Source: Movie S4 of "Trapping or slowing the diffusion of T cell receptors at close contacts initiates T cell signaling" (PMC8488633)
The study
The authors attach different adducts to the TCR of T cells resting on supported lipid bilayers, and test how receptor position and mobility in cell/bilayer contacts relate to signalling.

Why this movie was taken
It belongs to a set of single-molecule movies comparing TCRs carrying different labels. Here Jurkat T cells carry UFabROH6, an anti-CD3ε Fab extended with the CD45RO extracellular region and a His tag that can bind nickel lipids in the bilayer. Labelling is sparse. Left: Alexa 488-CD58 on the bilayer (CD58 binds CD2 on the T cell). Right: TCRs bound by TMR-UFabROH6, seen as spots. Both are in greyscale. Green outline: thresholded CD58 accumulation zone, taken as close contact. Magenta circles: molecules localised inside it in that frame. Coloured lines: tracks (last 30 frames; colours arbitrary). CD58 was imaged before and after tracking, so the left panel may be a still. TIRF microscopy, 200 frames at about 12 Hz (about 17 s). Scale bar 2 µm.

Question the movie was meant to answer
How do individual UFabROH6-bound TCRs move, inside and outside the CD58 zone?

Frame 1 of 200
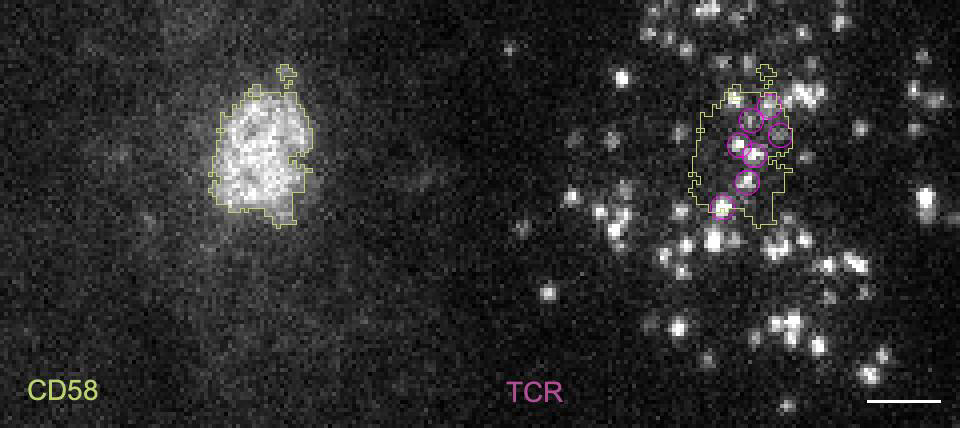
The Jurkat T cell has formed a close contact with the bilayer. Its CD2 binds mobile CD58 and traps it, so CD58 is concentrated in one patch, about 2.8 by 3.7 µm, above a dim background of probably unbound ligand. In other work, CD2–CD58 holds the membranes roughly 15 nm apart, whereas the CD45RO extracellular region is about 21.6 nm tall (PMC11969063). A gap that narrow tends to exclude the phosphatase CD45, which favours phosphorylation of TCRs inside by Lck.

Here the Fab on CD3ε carries the CD45RO extracellular region, making the TCR complex tall, and its His tag can anchor it to nickel lipids. The adduct could therefore keep receptors out of the gap, slow them by coupling them to the bilayer, or both. Tracking will separate position from mobility.

At the start, exclusion is not evident. Seven receptors are localised inside, about 0.75 per µm², much like the roughly 0.7 per µm² in the surrounding 1.5 µm. They lie mainly toward one side, while much of the other half is empty. Some may sit at the contact edge or in local gaps where the membranes are farther apart. Spots outside show that membrane there also lies within TIRF range, though some could be Fab bound to the bilayer alone. One frame cannot show whether any receptor is moving.

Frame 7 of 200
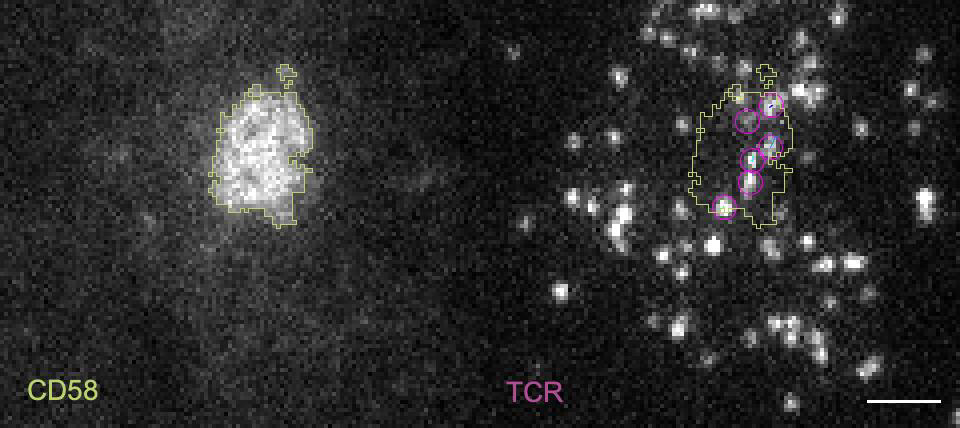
Over this first half second, the labelled receptors inside the contact mostly stay where they were, so the tall adduct has neither cleared them from the CD58 zone nor let them roam. The receptor on the zone's lower border and the one above it shift by about 0.1 µm or less, close to localisation error. One dimmer receptor near the opposite flank moves about 0.4 µm inward, so at least one TCR is mobile within the gap.

The count falls from seven to six because one spot fades by frame 3 and is gone at frame 4 without crossing the boundary. This is probably bleaching or blinking, though Fab release is possible.

Outside, most spots also keep their places, while one isolated receptor drifts about 0.3 µm. Fab on a fluid bilayer lipid alone should usually travel farther, which weakens that explanation for these slow spots. Bilayer tethering or cytoskeletal confinement could hold them; this movie alone cannot separate the two.

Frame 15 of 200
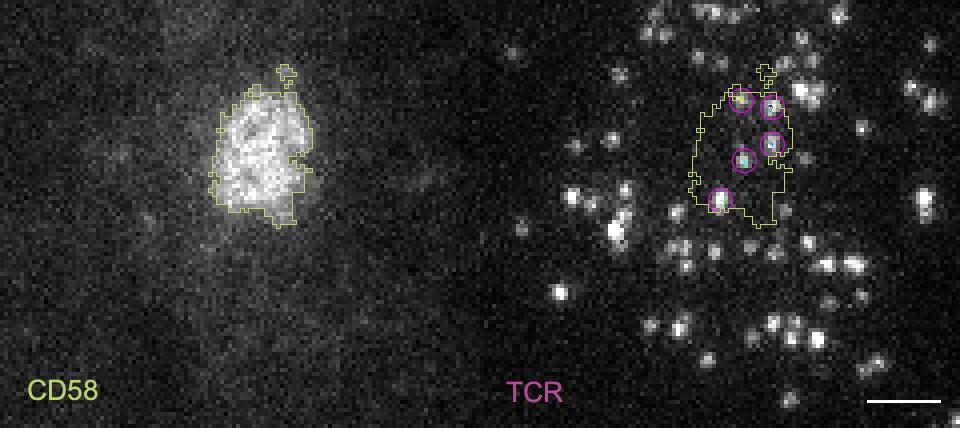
The tall, Fab-bound TCRs inside the contact still make only short, local movements over these 0.7 s, as expected if something restrains them. The receptor near the zone's centre wanders about 0.25 µm, and the bright one at its lower border shifts about 0.2 µm inward, while the two along the far flank move 0.1 µm or less. One of these made the larger excursion earlier, so its mobility may be intermittent, perhaps from transient release of a bilayer or cytoskeletal hold.

The localised count is five rather than six, but no receptor visibly crosses out. One TCR below the centre dims and vanishes after frame 11 within about 0.1 µm of its starting place, while its neighbour, the central receptor, comes close to it. A faint one near the top also goes; bleaching is likelier than expulsion. A receptor already on the upper border is again scored inside after a tiny shift, so the boundary count is sensitive to localisation error. The zone's other half stays nearly empty, but such slow receptors could hardly have filled it yet.

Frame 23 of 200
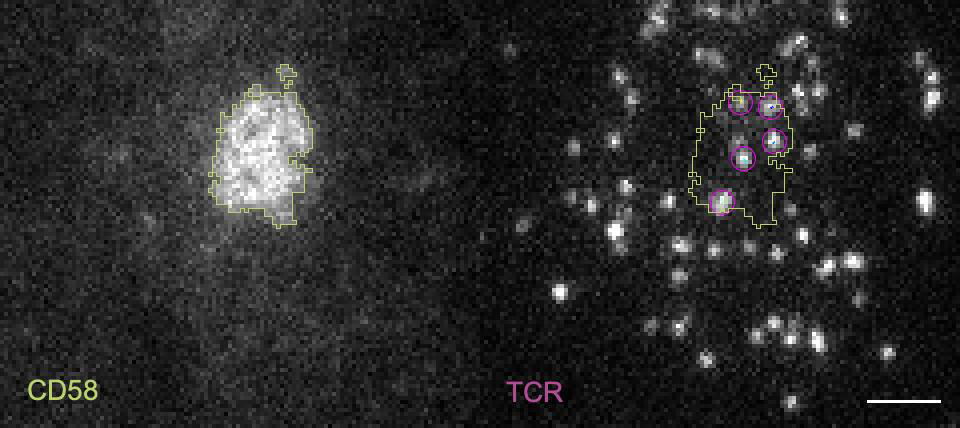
Five tall, Fab-bound TCRs stay held almost in place inside the contact. Over these 0.7 s each ends about 0.1 µm or less from where it began, and none crosses the boundary. A freely diffusing TCR at roughly 0.05 µm²/s would usually cover 0.3–0.4 µm, and that is a modest yardstick: mobile CD3ε in Jurkat cells on bilayers moves at 0.07–0.1 µm²/s in other work (PMC5539329). Confinement is therefore the better reading. The two receptors that shifted earlier are now as quiet as the rest, which fits intermittent restraint but is also near localisation error.

Two faint extra molecules are scored inside for a few frames each, and neither is seen crossing in. The one above the central receptor, at frames 19–24, appears within 0.1 µm of where a receptor faded at frame 4. The same receptor has probably blinked back on after more than a second, having hardly moved meanwhile. This supports label loss rather than escape for that spot. The other, on the upper border opposite the far flank at frames 17–20, could be a dim edge receptor.

Outside, mobility is more mixed. Several bright spots stay put, while two just beyond the lower flank move 0.2–0.25 µm without entering. Restraint may be tighter inside, but five receptors are too few to say, and bilayer tethering remains only one possible cause.

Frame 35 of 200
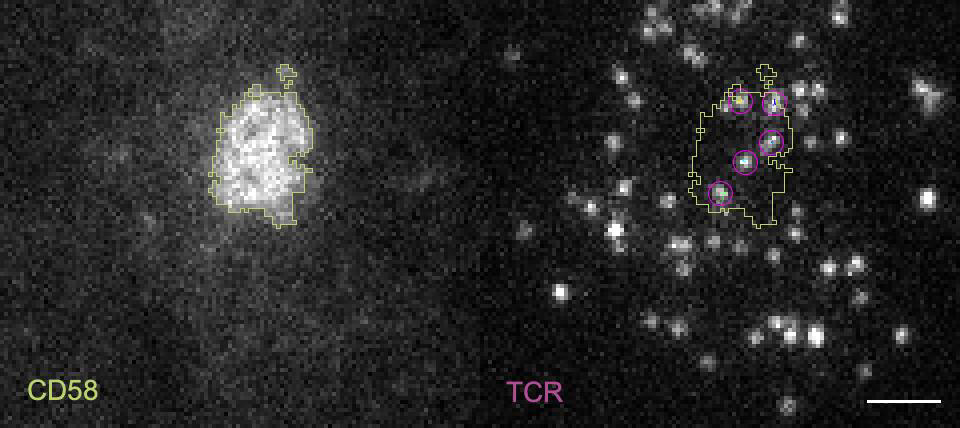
The tall, Fab-bound TCRs inside the contact remain held near their positions for another second. The same five stay localised and none crosses the boundary. Four end about 0.1–0.2 µm from where they began, against roughly 0.45 µm expected at the 0.05 µm²/s cited earlier. Staying so close for longer makes restraint more convincing than chance.

The fifth, at the lower border, shifts about 0.2 µm inward, mostly in one step around frames 29–31. Its spot is bright and elongated beforehand and dimmer and more compact afterwards, so one of two neighbouring labelled molecules may have bleached, moving the apparent centre. Its earlier 0.2 µm inward shift could also reflect such overlap, so it is weak evidence for release from a tether.

Outside, one receptor drifts about 0.4 µm toward the contact without reaching it, and another at the periphery moves about 0.6 µm, while several bright neighbours hardly move. Restraint therefore looks uneven across the outside population. Bilayer anchoring of only some adducts could explain that, as could cytoskeletal hold.

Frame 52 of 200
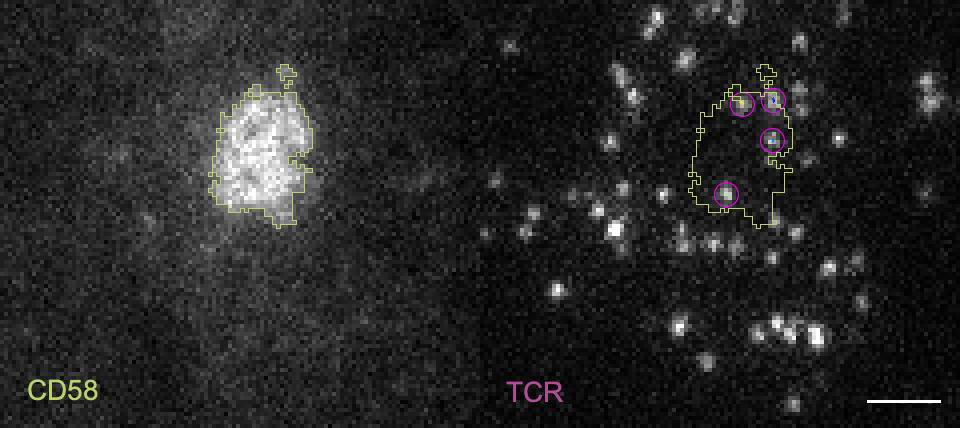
The contact loses one more labelled TCR without any receptor leaving it. The central, Fab-bound receptor stays in place to frame 41, is dim at frame 43 and gone by 46. Such abrupt loss fits bleaching of a single dye, though blinking or Fab release is possible. No labelled receptor is seen crossing in to replace it. Faint signal does appear at the notch in the far flank, beside the receptor there, and could be a dim molecule on the boundary.

The three receptors along the upper border and far flank end about 0.15 µm or less from where they began over 1.4 s, against roughly 0.5 µm expected at 0.05 µm²/s. The lower-border receptor creeps about 0.15 µm sideways, parallel to the border. Its spot now stays compact, so overlapping molecules explain this drift less well than the earlier shifts. A weak hold, or a tether that itself moves slowly, would fit.

The clearest movement is just outside. One TCR beside the lower flank travels about 0.6 µm along the contact edge to its lower corner, without being scored inside. Most other bright receptors stay put, so restraint is not shared by all. New spots also appear at the field's far edge; these could be freer TCRs or Fab on bilayer lipid alone.

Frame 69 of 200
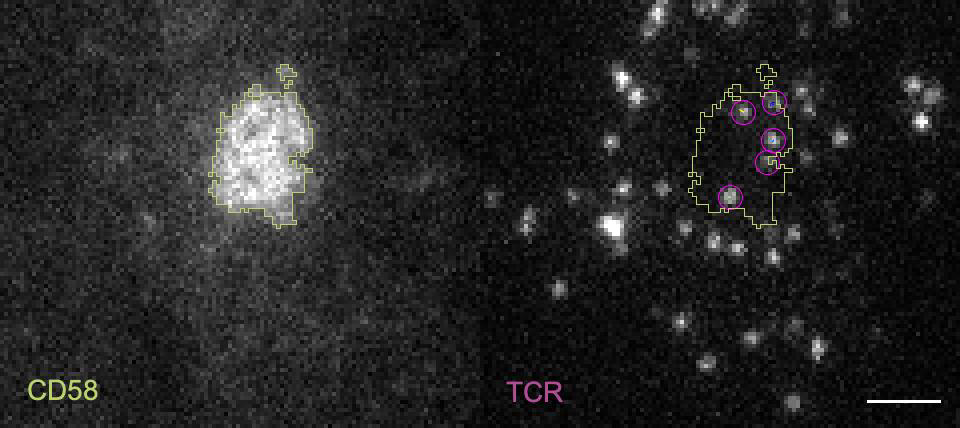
The contact still holds the same four Fab-bound TCRs over another 1.4 s, with no clear entry or exit. The receptor on the upper border shifts about 0.2 µm into the zone within the first quarter second, then stays near its new place. A step followed by a stop fits intermittent restraint, though it is a small, single event. The two flank receptors end within 0.1 µm of where they began. The lower-border TCR moves another 0.15 µm or so along the border, in the same direction as before. Together these steps look more like slow drift, roughly 0.1 µm per second, than random jitter, as if its anchor were itself moving.

A fifth molecule is scored at the last frame beside the boundary notch. Faint signal has sat on the boundary there since about frame 40, so this is probably a real, dim receptor already straddling the edge rather than a new arrival.

Outside, the receptor at the lower corner stays within about 0.3 µm of it, touching the boundary without being scored inside. Several bright spots dim or vanish without moving toward the contact, so label loss, probably mostly bleaching, is not peculiar to the close contact. One receptor probably travels about 0.5 µm to overlap a bright, stationary neighbour; overlap does not show binding.

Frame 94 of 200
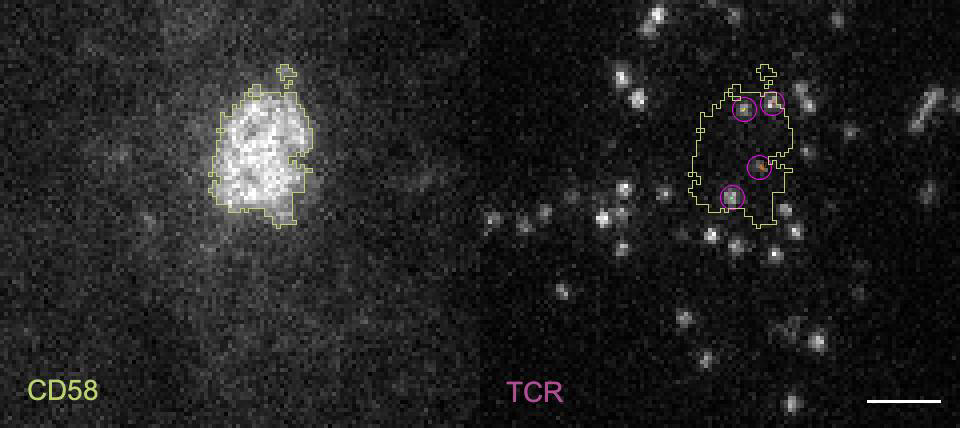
The contact loses another labelled TCR without anything visibly leaving it. The Fab-bound receptor midway along the far flank holds its position to frame 82 and is gone at 86, so bleaching, blinking or Fab release is likelier than escape. The two upper receptors and the lower-border one end about 0.1 µm or less from where they began over 2.1 s, against roughly 0.65 µm at 0.05 µm²/s. The lower-border TCR has thus stopped drifting.

The dim receptor beside the notch is now scored steadily and shifts about 0.2 µm inward from the boundary. It is the nearest thing to an entry so far, though a short one that began on the edge. A second faint molecule, scored only at frames 76–78, moves about 0.4 µm in 0.17 s near the lower flank and is then lost. If it is one molecule, it is far more mobile than the held receptors, so the contact may also admit a freer population that is hard to follow.

Outside, the lower-corner receptor goes back around the corner to the flank, about 0.6 µm, keeping beside the boundary without crossing it. At the far periphery, a group draws together at frame 91 and then stretches into a streak about 1 µm long, which could be overlapping or fast-moving molecules, or a membrane protrusion.

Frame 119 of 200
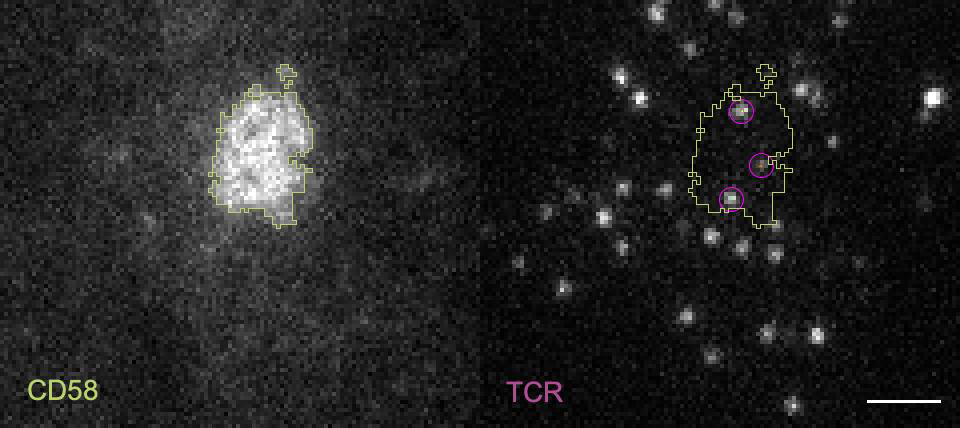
The contact loses another label, on its upper border, while its remaining Fab-bound TCRs stay restrained. That receptor dims by frame 107 and is gone at 115. No new spot appears just outside, so bleaching or blinking is likelier than exit, although a molecule at the edge needs little movement to leave. The other three end about 0.1 µm or less from where they began over 2.1 s. The dim receptor beside the notch, which moved earlier, is now still too, again fitting intermittent restraint.

Just beyond the lower flank, the same mobile edge receptor returns about 0.4 µm to the contact's lower corner. It touches the boundary again but is not scored inside. Repeated travel along the rim without crossing is what a barrier to a tall, unanchored adduct would produce, although one molecule could also do this by chance.

At the periphery, the streak becomes one compact spot by about frame 104, which dims and then nearly doubles in signal by 119. Several labelled molecules drawing together, a thin protrusion retracting, or membrane settling closer to the bilayer could explain this; overlap alone does not show clustering.

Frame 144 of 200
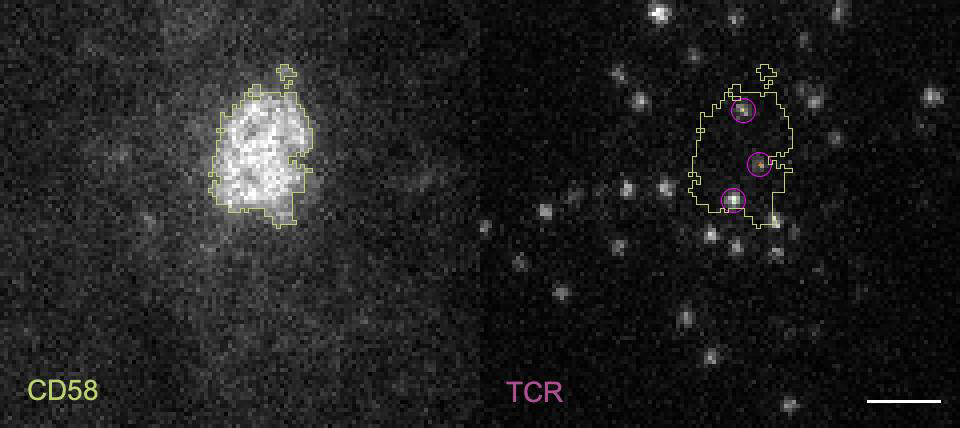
The contact keeps its three labelled, Fab-bound TCRs firmly in place, and for once loses none of their labels. Each ends about 0.1 µm or less from where it began over 2.1 s, including the dim receptor beside the notch, so its earlier inward shift now looks like a single excursion between long pauses.

A fourth molecule is scored inside at frames 135–136, at the contact's lower corner, but not from 137. This is the mobile edge receptor, which has sat on that corner since about frame 119. It is straddling the boundary rather than entering and being expelled, so the brief scoring says little about a size barrier.

Outside, the three receptors just below the contact are nearly as still as those inside, moving 0.2 µm or less, so restraint is not unique to the CD58 zone. The very bright peripheral spot loses over a third of its signal by frame 131 and more than half by 144 without moving, as expected if several overlapping labels bleached, though some may have moved away.

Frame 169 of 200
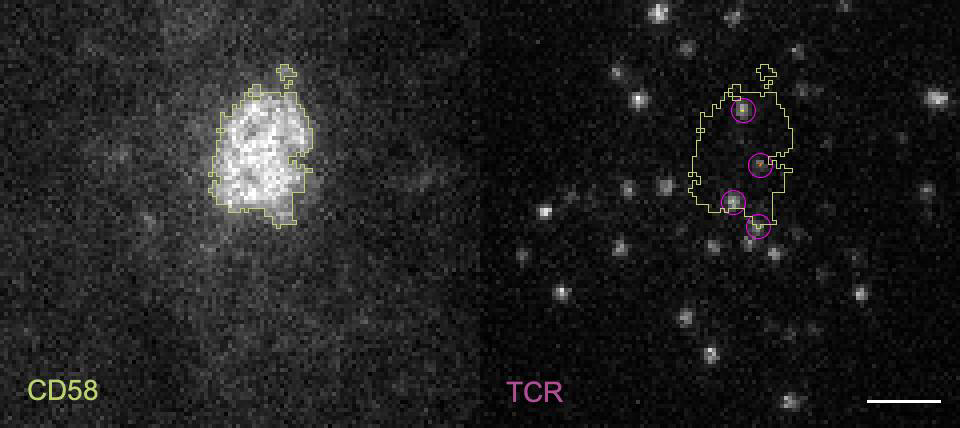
The contact keeps its three interior, Fab-bound TCRs held for another 2.1 s, each ending 0.1 µm or less from where it began. That includes the dim one beside the notch, which has stayed put since its single excursion. No label is lost inside, and the opposite half of the zone remains empty.

The action is at the lower corner. The mobile edge receptor shifts about 0.5 µm along the boundary, mostly by frame 156. It is scored inside at 161–163, outside at 165 and inside again at 169. It has now moved along more than 1 µm of the contact's rim, yet its crossings all stay at the rim, so they show neither real entry nor clear exclusion.

Just below, one TCR moves roughly 0.4 µm toward that same spot and another moves 0.3 µm away, whereas receptors beside the opposite flank barely move. Local release from bilayer tethers or cytoskeletal hold could loosen this group, but the movie cannot distinguish these.

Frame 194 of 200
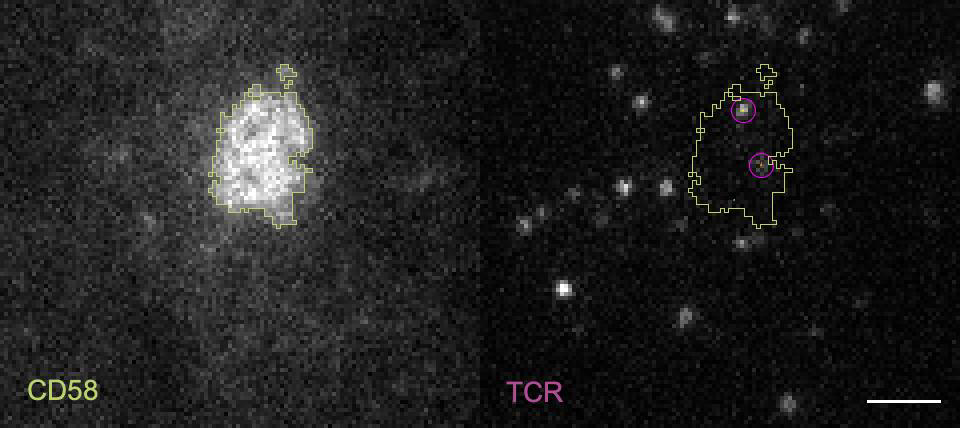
The contact loses the label on its lower-border TCR, leaving two localised inside, while its Fab-bound receptors stay restrained to the end. The lost receptor is bright and in place at frame 190 and gone one frame later, with no matching new spot just outside. A one-step loss fits bleaching, blinking or Fab release better than exit. The upper receptor and the one beside the notch end about 0.1 µm or less from where they began.

The mobile edge receptor is outside from frame 173, at first merged with its neighbour beyond the rim. From about frame 186 a dim spot, probably the same receptor, is again resolved about 0.15 µm from the rim. It is not scored inside again, but one short retreat is weak evidence for a size barrier.

Outside, receptors beside the opposite flank barely move, while several others fade in place. Fading labels thus explain most of the fall from seven to two inside, and slow movement prevails on both sides. Bilayer tethering fits, but separating it from cytoskeletal hold needs comparison with an adduct that cannot bind nickel lipids.

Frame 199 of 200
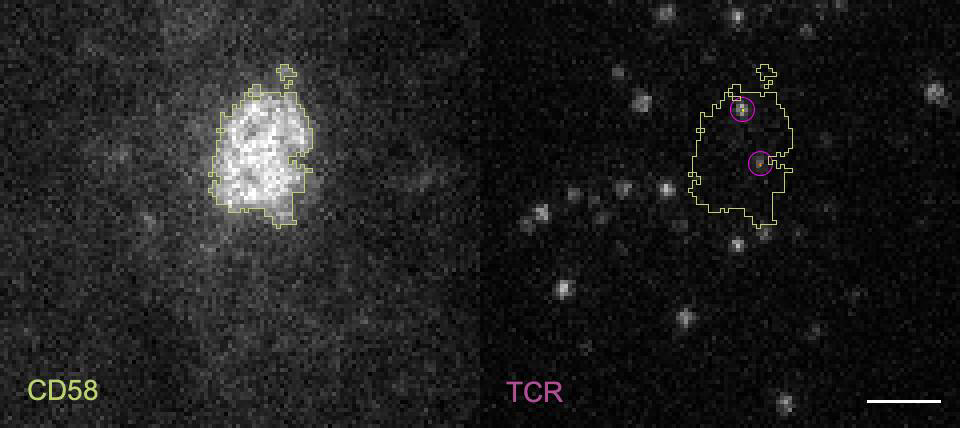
The tall, Fab-bound TCRs inside the contact stay restrained through the final 0.4 s. The upper one and the one beside the notch each move less than 0.1 µm, against about 0.3 µm expected at 0.05 µm²/s, though so short an interval adds little by itself. The lower-border receptor does not reappear, making a brief blink less likely than bleaching or Fab release.

The edge receptor, probably the same one, remains resolved from its neighbour, about 0.2 µm beyond the rim. It does not enter, so it has lingered at the edge rather than been driven away. Elsewhere outside, receptors flicker in brightness but hardly move.

Slow movement on both sides of the boundary therefore describes most of the TCRs that could be followed. Very mobile molecules may blur at about 12 Hz and be missed, so this movie cannot rule out a faster population.

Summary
The Jurkat cell's CD2 traps CD58 in one close contact, whose gap (about 15 nm in other work, PMC11969063) should disfavour tall proteins. The adduct makes the TCR complex tall and lets it bind bilayer lipid, so it could exclude receptors, slow them, or both.

At the start, seven labelled receptors were inside, about as dense as in the surrounding 1.5 µm. By frame 23 (about 1.8 s) there were five, held nearly in place. The lower-border receptor drifted slowly along the border between frames 35 and 76, then stopped, and was only about 0.35 µm from its start by frame 144 (12 s), against roughly 1.5 µm expected at 0.05 µm²/s. The notch receptor moved about 0.2 µm inward from the boundary between frames 69 and 94, then stayed put.

By frame 199 (16.5 s) two remained inside. Most losses were spots fading in place, probably by bleaching or blinking, and one apparently returned at frames 19–24, so the falling count does not show expulsion. Outside, many receptors were equally still, though some moved 0.3–0.6 µm. The CD58 panel is a still, so contact remodelling cannot be judged.

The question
Largely answered for this cell. Inside the CD58 zone, tracked TCRs are nearly immobile, at about 0.001–0.005 µm²/s, with occasional short shifts (frames 1–76) and long pauses (94–199). Outside, the median is also about 0.004 µm²/s, but mobility is more mixed. One faint, possibly single molecule moved 0.4 µm inside at frames 76–78, so a faster, poorly tracked population is possible. No receptor clearly entered or left the interior.

The companion movies, one cell each, sharpen this. With the same tall adduct but no His tag, receptors are nearly absent from the CD58 zone (about 0.2 per µm² against 0.9 around it) and move faster outside (about 0.01 µm²/s). With the small Fab they fill the contact, and outside it move at about 0.03 µm²/s. Bilayer binding therefore probably both slows the tall receptors and lets them stay in the contact. A slow state near 0.0025 µm²/s also exists for CD3ε without such tethers (PMC5539329), so cytoskeletal or microcluster hold may contribute. Few inside tracks and cell-to-cell variation still limit the comparison.

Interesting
1. The most mobile receptor that could be followed near the contact never leaves its rim. From frame 1 to about 168 (14 s) it moves along some 1.3 µm of the edge at about 0.025 µm²/s, roughly ten times the interior receptors, and is scored inside only at the rim (135–136, 161–169). It may be an adduct not anchored to lipid and therefore kept out by its height, while anchored ones are trapped where they are. Low confidence, from one molecule. Many edge tracks with and without imidazole would test this.

2. Some receptors pause for seconds between short steps, or drift and then stop. Tethers or cytoskeletal holds may release briefly, or move. Moderate confidence in the pauses, low in the cause. His-tag removal would test tethering and latrunculin the cytoskeletal hold; longer-lived dyes would give dwell times.

3. A peripheral group of labels forms a streak at about frames 94–97 (8 s) and one compact spot by 104, brightest near 119 (9.8 s), which then dims in place. A retracting protrusion could gather TCRs, or molecules may simply overlap. Low confidence. Imaging a membrane dye or F-actin with the TCRs, and counting bleaching steps, would separate these.

